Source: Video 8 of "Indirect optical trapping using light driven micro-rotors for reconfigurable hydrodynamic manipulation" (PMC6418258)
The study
The authors use holographic optical tweezers to turn small rotors in water and, with camera-based feedback, use the resulting fluid flow to act on nearby objects without aiming the laser at them.

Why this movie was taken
It tests a version of the system that tracks both the position and the in-plane orientation of one target, a free baker's yeast cell, and uses three rotors to act on both. Each rotor is a ring of five yeast cells held in optical traps (1064 nm laser); the target lies between the three rings. In the paper's experiments targets rest on the bottom of the sample cell, so only motion in the image plane is addressed. Brightfield, single panel, no fluorescent marker. The overlaid orange cross-hair marks the desired location and orientation of the target; the blue cross-hair marks its tracked location and orientation. The printed clock runs from 0 min 0 s to 4 min 60 s. Scale bar 10 µm.

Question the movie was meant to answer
How do the position and orientation of the target yeast cell behave over time while the three rotors are driven by feedback?

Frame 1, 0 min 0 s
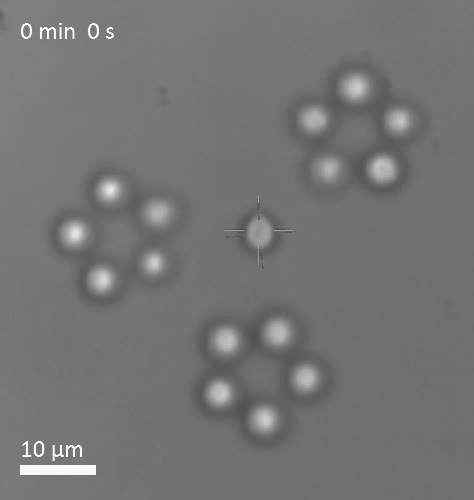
The target is a single budding-yeast cell lying free between three rings of five optically trapped yeast cells. Yeast has no flagella and does not swim, so this cell can be moved only by thermal agitation and by the surrounding water. At this scale viscosity overwhelms inertia: when a ring turns, it drags fluid around it, and the target should drift and spin with that flow, then stop almost as soon as the ring does. Three rotor rates give three controls, enough in principle for two position coordinates and one in-plane angle. Left alone, a cell this size would probably wander several micrometres and lose its orientation within minutes, so the test is whether feedback can counter that.

At the start, the target is slightly oval, about 3.1 by 3.8 µm across its bright body, with no visible bud. That modest elongation probably gives the tracker its angle. Its tracked cross-hair lies within about a micrometre of the desired one and is tilted by only a few degrees, so it begins close to its set point. All rings are complete, centred roughly 18–19 µm from it. Their cells look brighter-centred than the target, probably because they are held at a different height. One frame cannot show whether the rings are turning.

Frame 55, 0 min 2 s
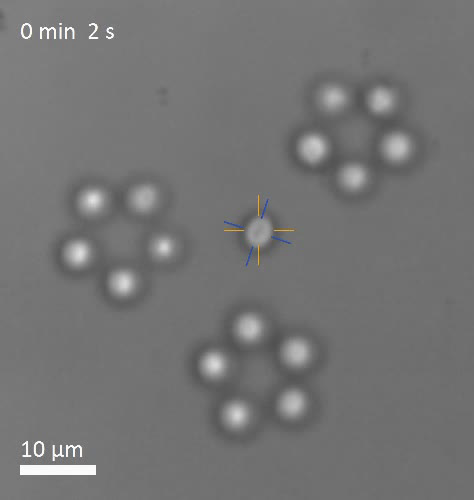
The rotors are turning, and the target's orientation changes far more than its position. The cell stays within about 0.6 µm of its set point. It begins tilted several degrees counter-clockwise, passes through alignment at about 0.7 s and leans roughly 20° clockwise by 1.5–2 s. The drawn cross-hair makes the same swing about 0.6 s ahead of the pictured cell, so the cell's outline is the safer guide to its timing relative to the rings.

All three rings first turn counter-clockwise, then reverse at about 0.7–0.8 s, within roughly 0.1 s of the cell passing alignment, and keep running clockwise. They therefore turn in the same sense as the cell's tilt. That would be corrective if each ring spins its neighbour opposite to itself, which is expected: near a wall, flow around a rotor falls off about as the inverse cube of distance, and its shear counter-spins a neighbour (PMC10336088). The first part of the swing fits this coupling. The cell then goes on turning clockwise for more than half a second after the rings have reversed. Momentum cannot explain that, and the rings answered too promptly for feedback delay to explain much of it; rotational Brownian motion, roughly 10° in a second for such a cell, is the likelier cause.

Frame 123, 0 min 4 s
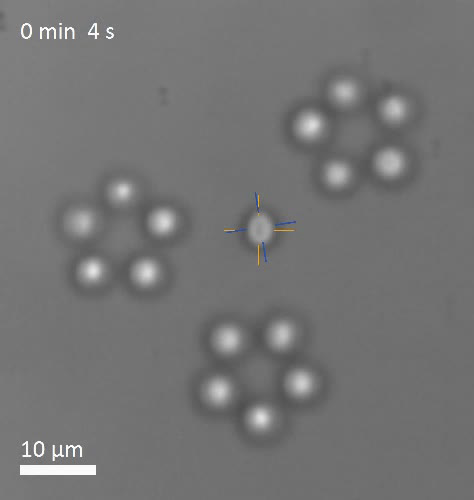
The counter-rotation that the rings probably drive now dominates, and the target cell turns back to its desired orientation. It rotates counter-clockwise by about 20° in two seconds, from roughly 20° clockwise to near alignment just before 4 s, while its centre stays within about half a micrometre of the set point. The cross-hair, which runs ahead of the pictured cell, already reads about 9° counter-clockwise.

All three rings circle clockwise throughout: about 0.7 of a turn for the left and lower rings and just over one turn for the upper-right ring. The upper-right and lower rings slow as the cell nears alignment. Clockwise rings and a counter-clockwise return strengthen the idea that rings spin this cell opposite to themselves. Thermal rotation would typically give about 14° over this time, so flow probably did much of the turning, though chance is not excluded. Slowing that keeps pace with the shrinking tilt points to a prompt correction rather than a late one.

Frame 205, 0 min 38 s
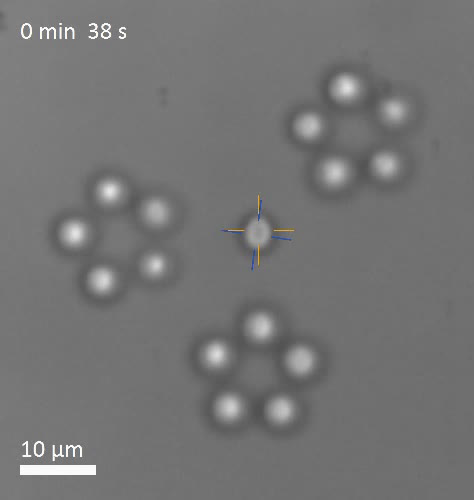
Feedback is now probably holding the cell in both coordinates, converting free wandering into excursions that are pulled back to the set point. At about 4 s, as the cell passes alignment, all three rings reverse from clockwise to counter-clockwise. The cell reaches roughly 8° counter-clockwise, then is within a few degrees of alignment by 5 s. That again fits rings spinning the cell opposite to themselves. The rings also differ in speed: if each drags fluid around itself, their combined push at the cell points toward the set point through nearly all of these first five seconds.

From then on the movie runs fast. The tilt changes sign repeatedly, mostly within 11°, and the centre stays within about 0.9 µm until 35 s. The cell then leans 18° counter-clockwise and lies 1.4 µm off, toward the lower ring and away from the left one. By 38 s it is back within half a micrometre and about 7° clockwise. Unconfined diffusion over 34 s should typically turn such a cell roughly 60° and move it about 2–3 µm, so active restoring flow is the likelier explanation; adhesion would not explain its repeated turning. The rings stay intact and keep changing angle, but in the fast section a ring may make nearly a whole turn between views, so its direction is lost.

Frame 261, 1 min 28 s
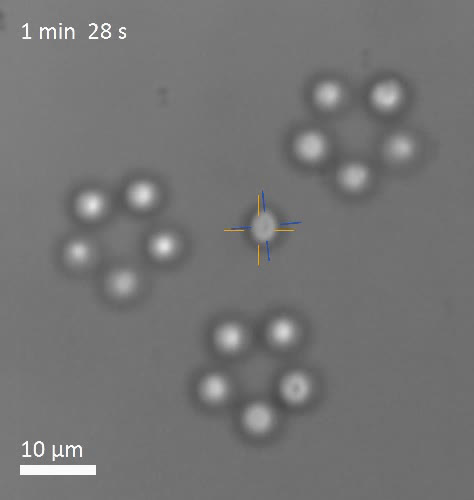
Corrective flow is probably still containing the cell's thermal wandering, but its hold is elastic rather than rigid, and this interval holds the largest displacement so far. From 40 to 44 s the cell leans progressively to about 25° counter-clockwise while its centre moves 2.0 µm toward the lower ring. The tracked angle is back near alignment by 46 s, while the centre is still 1.7 µm off. By 47 s the centre is within about 0.7 µm, farther and faster than diffusion would typically carry it. So both coordinates can stray together and both can recover within a few seconds.

The remaining excursions are smaller. The cell's tilt stays within about 11° either way. Its centre stays within 0.9 µm, apart from about 1.2 µm on the lower-ring side near 1 min 14 s, and it ends about 0.8 µm off, toward the upper-right ring and 5° counter-clockwise. Unconfined diffusion over these 50 s would typically move it about 3 µm and turn it roughly 70°, so repeated return without cumulative drift strengthens the case for feedback. The rings remain intact; their changing angles cannot establish which flow made each correction.

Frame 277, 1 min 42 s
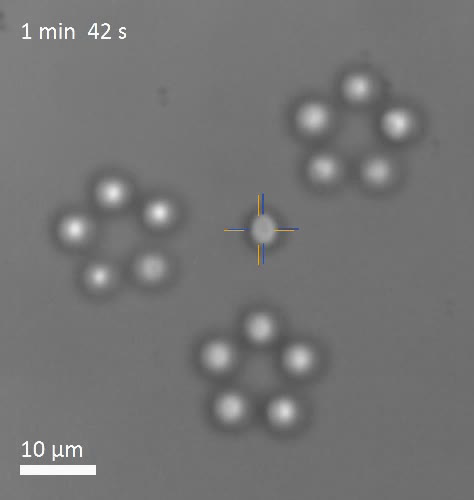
The target is still held by a balance between thermal agitation and, probably, flow from the rotors, and its hold is now tighter than near 44 s. Its centre crosses from the upper-right-ring side of the set point to the opposite side by 1 min 31 s, then returns and stays within about 0.8 µm. Its orientation changes sign again: roughly 2° counter-clockwise, 12° clockwise at 1 min 33 s, 6–9° counter-clockwise from 1 min 36 s, then almost aligned at 1 min 42 s.

Each of these steps is small enough to be Brownian. The evidence for feedback is that they do not add up: free diffusion over 14 s would typically turn the cell about 40° and move it nearly 2 µm. Alignment recovers while a 0.7 µm offset remains, so angle and position need not relax together.

The left ring's flatter cell lies in nearly the same place at 1 min 38 s and 1 min 42 s but about half a turn away in between, so the ring was turning, either there and back or all the way round.

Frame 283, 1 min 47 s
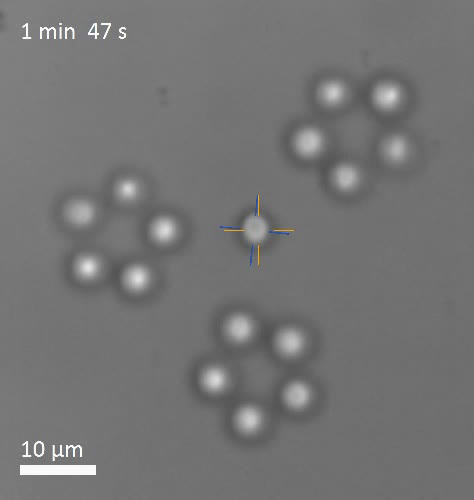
The target is still drifting and turning about its set point, but over these five seconds its angle is more clearly restrained than its position. It begins about 0.7 µm on the upper-right-ring side, crosses over, and ends about 0.5 µm away on the left-ring side. Free diffusion would typically carry it about as far, so this crossing alone could be thermal, a corrective flow or both.

Its orientation goes from near alignment to 2–3° counter-clockwise, then 2–3° and finally 5–6° clockwise. Unconfined rotation would typically spread it by some 20–25°, so the small range is consistent with feedback on angle, though one short interval cannot prove it. The final tilt has grown while the position error stayed near 0.5 µm, again showing the two need not relax together.

The left ring is certainly turning: its one flatter-looking cell jumps at least about a fifth of a turn between successive views. Its direction remains ambiguous, so no correction can be assigned to this rotor.

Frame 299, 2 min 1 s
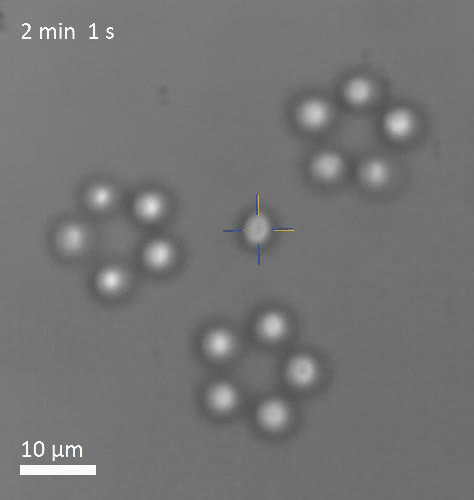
The target cell ends this interval close to its set point in both coordinates, probably because flow from the rotors keeps cancelling its thermal wandering. It starts about 6° clockwise and 0.4–0.5 µm off toward the left ring, and swings to about 6–7° counter-clockwise a second or two later. By 1 min 50 s it is about 9° clockwise, and 6° at 1 min 52 s and 1 min 54 s. By 1 min 56 s it is almost aligned, but the approach is not smooth: at 1 min 57 s it is 0.9 µm away from the left ring and 7° counter-clockwise, before it ends within about 3° and 0.1–0.2 µm. Its outline is only slightly oval, so the tracked angle is itself uncertain by a few degrees.

Free diffusion over 14 s would typically turn such a cell about 40° and move it nearly 2 µm, so confinement of both coordinates favours feedback over chance.

The left ring's flatter cell occupies nearly the same place at 1 min 52 s and 1 min 54 s, then moves nearly half a turn away as the target's tilt disappears. That timing fits a correction, but whole turns between views remain possible, so it does not establish cause.

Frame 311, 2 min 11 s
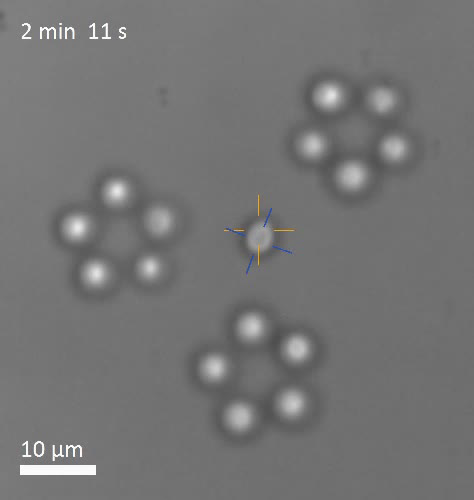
The target's orientation now swings more widely than in any earlier interval, so control of its angle has loosened while its position stays within about 1.1 µm. From near alignment, the cell is tilted about 18° clockwise a second later, 15° counter-clockwise at 2 min 4 s and 28° at 2 min 6 s. It then eases back through 13° and 4°, and ends about 20° clockwise, with its outline leaning the same way.

The 33° reversal in two seconds and the final 25° jump exceed the typical thermal steps of 10–14°. A large thermal kick, a tracking error on this nearly round cell or overcorrection could each contribute, although the rings' prompt reversals in the first five seconds give no sign of the long delay that overcorrection would need. The spread of angles resembles free rotation over ten seconds, so this interval alone does not show angular confinement, and the stronger restraint of angle seen near 1 min 47 s was temporary.

The cell ends roughly 1 µm toward the lower ring. All rings keep turning, but whole turns between views leave their directions ambiguous.

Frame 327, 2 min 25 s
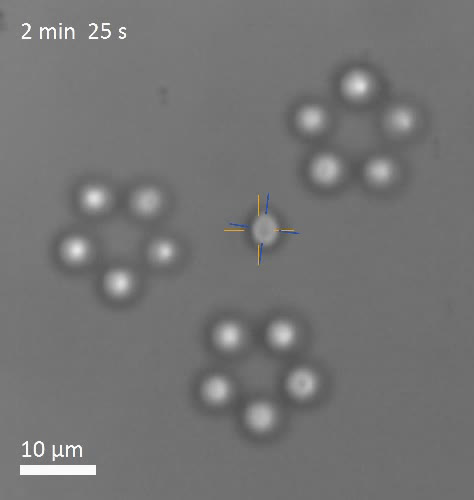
The target cell regains its alignment, so the wide angular swings after 2 min 1 s were a temporary loosening rather than a failure of control. Its tilt falls from about 20° clockwise to 12–13° at 2 min 13 s and nearly zero by 2 min 16 s. Later views stay between roughly 8° clockwise and 4° counter-clockwise. Free rotation could produce the recovery alone, but would typically spread the cell about 30° over the following nine seconds, so renewed feedback restraint is more likely.

Position follows a different course: the cell returns to within about half a micrometre, then drifts roughly 1.2 µm away from the left ring by 2 min 24 s and ends about 0.9 µm away.

In the last second, the left ring's flatter cell shifts by about a quarter-turn counter-clockwise, if it took the shorter path, as the target turns some 12° clockwise. That fits the opposite-spin coupling proposed earlier, but a thermal turn of about 10° is also typical.

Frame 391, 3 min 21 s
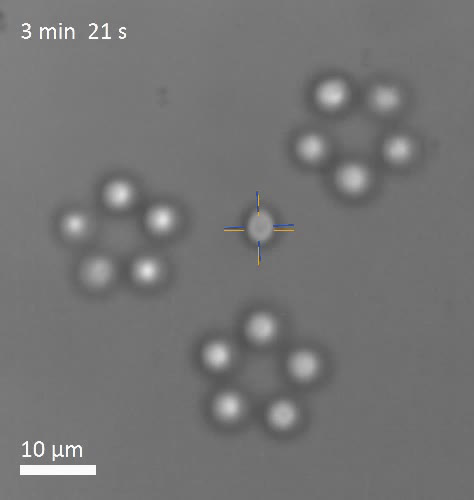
The target cell makes repeated excursions in both coordinates through this near-minute and each is reversed, most likely because rotor-driven flow keeps cancelling its thermal wandering. Position strays first: the cell moves to 1.2–1.4 µm off, toward the upper-right ring, between 2 min 27 s and 2 min 31 s, then is back within about 0.4 µm by 2 min 33 s. Angle follows its own course. It reaches 13° clockwise at 2 min 43 s, 16° counter-clockwise at 2 min 52 s, 15° clockwise at 2 min 57 s and 12° counter-clockwise at 3 min. After that the cell quietens, staying within about 8° and 0.8 µm, and it ends 3° counter-clockwise and about half a micrometre off.

The tilts fall on both sides of alignment, so there is no steady bias, and none is as large as the 28° seen earlier. Swings of 13–16° within a few seconds are what thermal rotation alone would give; the evidence for restraint is that they do not accumulate, whereas free diffusion over 56 s would typically turn the cell about 75° and move it more than 3 µm.

The left ring's flatter cell keeps changing place, so rotation continues, with direction unresolved.

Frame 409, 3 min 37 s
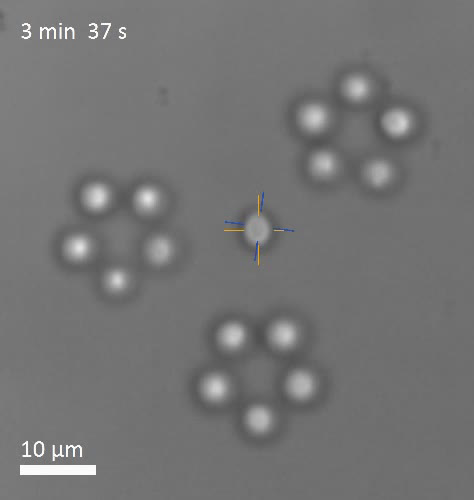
The target's orientation becomes livelier while its position stays tightly held. From about 3° counter-clockwise, the cell turns to 8° and then 15° clockwise by 3 min 30 s, its outline leaning with the cross-hair. It passes back through alignment to 12° counter-clockwise at 3 min 34 s and ends 7° clockwise. Its centre stays within about 0.7 µm and finishes within roughly 0.3 µm.

The two largest swings, about 18° in two seconds, are only slightly above typical thermal steps, so overcorrection is not needed to explain them. Feedback probably still restrains the cell, because free diffusion over 16 s would typically turn it 40° and move it about 2 µm.

The left ring's flatter cell occupies a quite different place in almost every view, about two seconds apart, so the ring is turning quickly and may make nearly whole turns unseen. Its motion here can neither support nor contradict the opposite-spin coupling proposed earlier.

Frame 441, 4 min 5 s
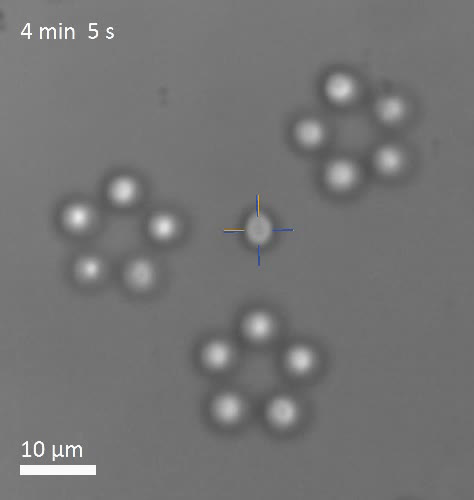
The target cell's orientation strays and recovers twice while its position stays close to the set point throughout. From 7° clockwise, the cell tilts to about 14° by 3 min 40 s, returns to near alignment by 3 min 44 s and leans 12° clockwise again at 3 min 47–50 s. Two seconds later it leans about 12° counter-clockwise. After a spell of 4–8° clockwise it makes its largest swing here, to about 23° counter-clockwise at 3 min 58 s. It is still 14° over two seconds later, then returns to within about 3° of alignment by 4 min 2 s and stays there to 4 min 5 s.

The reversal of 24° and the later one of about 31°, each within about two seconds, exceed the typical thermal step of about 14°, so flow may have added to them, but chance could produce them. The case for feedback is again the lack of accumulation: free diffusion over 28 s would typically turn the cell about 55° and move it 2–3 µm, yet it stays within about 0.8 µm and comes back to alignment.

The left ring's flatter cell changes place between views through these swings, so the ring is turning, but not in a direction that can be read.

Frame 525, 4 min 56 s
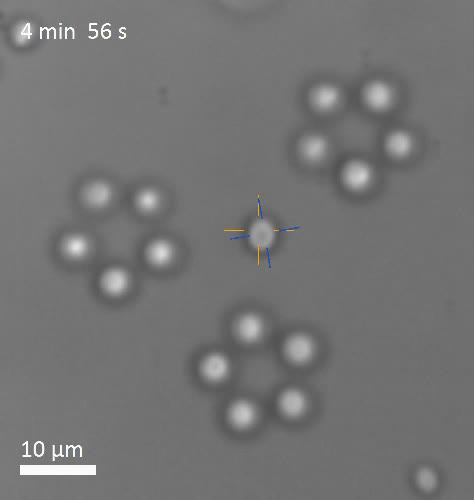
The target cell remains confined as the trial nears its end, with flow from the rotors probably still offsetting thermal wandering. It makes one of its larger excursions at 4 min 19–21 s, moving about 1.5 µm toward the lower ring while tilted 13° counter-clockwise, and is back within about 0.6 µm by 4 min 24 s. Its tilt also reaches 15° clockwise at 4 min 24 s and about 22° clockwise at 4 min 35 s before returning. At 4 min 45–48 s it lies 1.0–1.1 µm off, away from the left ring, nearly aligned. Free diffusion over 51 s would typically turn it some 70° and move it about 3 µm, so both coordinates are being brought back.

Untracked yeast now in view give a rough comparison: the one beyond the left ring shifts almost 3 µm between 4 min 17 s and 4 min 56 s. It may lie at another height and feel different flow, so it is not a clean control.

Within the final second, where the movie again runs slowly, the cross-hair swings to 18° and then 10° counter-clockwise, while the pictured cell, which it leads by about 0.6 s, still leans only a few degrees. All three rings are already turning mainly counter-clockwise, the sense that would oppose such a tilt if rings spin the cell opposite to themselves.

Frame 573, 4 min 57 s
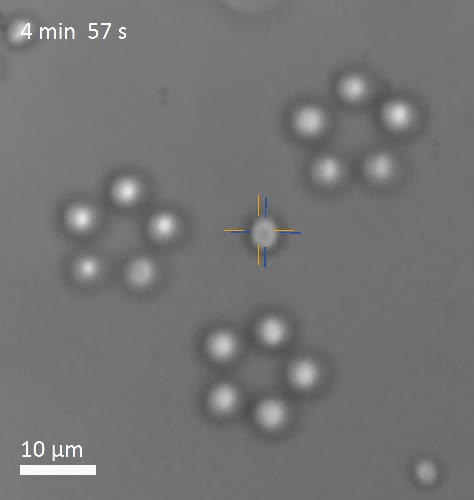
The target cell leans counter-clockwise and then turns back into alignment, probably because flow from counter-clockwise rings spins it clockwise. The pictured cell reaches about 15° counter-clockwise near the middle of this interval, then straightens to near zero by its end. The cross-hair, about 0.6 s ahead, has already straightened and made a small swing to 7° clockwise.

The left ring circles about half a turn counter-clockwise and the lower ring about three-quarters. The upper-right ring reverses briefly, then turns counter-clockwise. The left and upper-right rings turn fastest close to the time of greatest tilt, and the cell straightens afterwards, so ring speed follows the error with little delay and the return fits the opposite-spin coupling. A turn of 15° in a second is only somewhat more than thermal rotation would give.

Three rings turning the same way should add their spinning effects while largely cancelling each other's push on the cell between them. The faster lower ring would leave a net push toward the left ring, the right direction for correction, yet the cell ends about 0.9 µm off, slightly farther away from that ring. Thermal motion probably masks so small a push.

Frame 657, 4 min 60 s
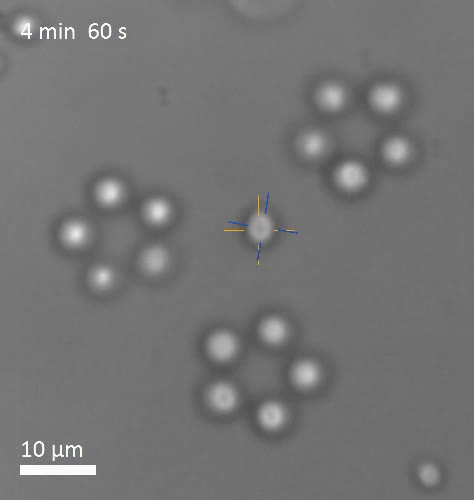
The target cell ends the trial still held by feedback. It passes alignment and leans clockwise, and the left and upper-right rings reverse to clockwise within about 0.1 s; the lower ring follows almost a second later. The pictured cell leans mostly 3–9° clockwise, reaching about 12° as the rings run fast, and is within a few degrees of alignment in the last view. The cross-hair, about 0.6 s ahead, shows this return earlier and closes on a new 9° clockwise reading, so small thermal tilts continue to arise. The sequence again has the rings turning with the tilt and the cell coming back against them, consistent with opposite-spin coupling.

The left ring makes about 0.9 turn and the upper-right ring about 1.3. The lower ring reverses later and makes less than half a turn, so the unequal speeds leave a net push toward the left ring. The cell does move that way, cutting its error from a peak of about 1.2 µm to about 0.4, though diffusion alone could do so.

Over five minutes, free diffusion would typically carry it 7–8 µm and erase its orientation. Tracked errors stayed within about 2.0 µm and 28°, good evidence that both were controlled.

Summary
The target yeast cell cannot swim, so only thermal agitation and moving water displace or turn it. Three rings of trapped yeast stir that water, and their three rotation rates can in principle correct two position coordinates and one angle. Viscosity dominates, so the cell's overshoots cannot be momentum; they are probably mostly thermal kicks.

The first and last five seconds run slowly enough to follow the rings. All three turn mostly together, clockwise when the cell leans clockwise and counter-clockwise when it leans the other way, reversing close to the moment the cell passes alignment. Differences in their speeds would push it toward the set point. In the first five seconds the cell swings from several degrees counter-clockwise to about 20° clockwise, then to about 8° counter-clockwise and back near alignment. Afterward it wanders repeatedly around its set point without accumulating drift. Its position strays most at 44 s, by about 2.0 µm, with a 25° counter-clockwise tilt, and recovers within four seconds. Its angle strays most at 2 min 6 s, 28° counter-clockwise, and recovers by 2 min 16 s. Smaller excursions recur to the end, including 1.4 µm at 2 min 29 s, 23° at 3 min 58 s and 1.5 µm at 4 min 21 s. At 4 min 60 s the cell is within a few degrees of alignment and about 0.4 µm off; the cross-hair, which runs about 0.6 s ahead of the pictured cell, reads 9° clockwise.

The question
Both position and orientation fluctuate around the desired values and keep returning for five minutes. In the fast section the tilt is within 10° in about four views of five and the centre within 1 µm in nine of ten. The typical change in angle is about 12° whether views are 4 s or nearly 2 min apart, and the typical displacement levels off at about 0.8 µm; free diffusion would keep growing, to 7–8 µm and a lost orientation. The angle forgets its last value within about two seconds, the position within a few, so the two need not recover together. Compare 0 min 0 s, 1 min 28 s, 3 min 37 s and 4 min 60 s for confinement, and 0 min 44 s and 2 min 6 s for the largest excursions.

The movie answers how they behave clearly, but why only partly. There is no rotors-off control, my free-diffusion figures are estimates, and ring directions cannot be read between 5 s and 4 min 55 s.

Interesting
1. The rings turn in the same sense as the cell's tilt, and the cell then comes back the other way (0 min 2–5 s, 4 min 56–60 s). That works as a correction only if rings spin the cell opposite to themselves, as expected from steeply decaying flow near a wall (PMC10336088). I am moderately sure; the cell also keeps turning clockwise against clockwise rings at about 1 s, probably thermally. Driving the rings open-loop at fixed rates, with tracer beads mapping the flow, would test it.

2. Some trapped yeast change appearance: one lower-ring cell shows a dark centre at 1 min 28 s, and mottled cells appear there at 4 min 60 s. They could be tumbling or shifting height in their traps, or showing a vacuole. I am unsure. A vacuole dye with focal stacks would separate these.

3. The target shows no bud and no obvious growth. It could be in G1, starved or dead; five minutes is too short to tell, as yeast generation times are usually 90 minutes or more (92–114 min in unexposed cells, PMC5712812). Confidence about its state is low. The trapped cells are the ones at risk from light: in other work 15 min in a 1064 nm trap was harmless at 19 mW but killed half the cells at 76 mW (PMC5712812). A viability stain and longer culture, comparing trapped with free cells, would reveal any damage here.

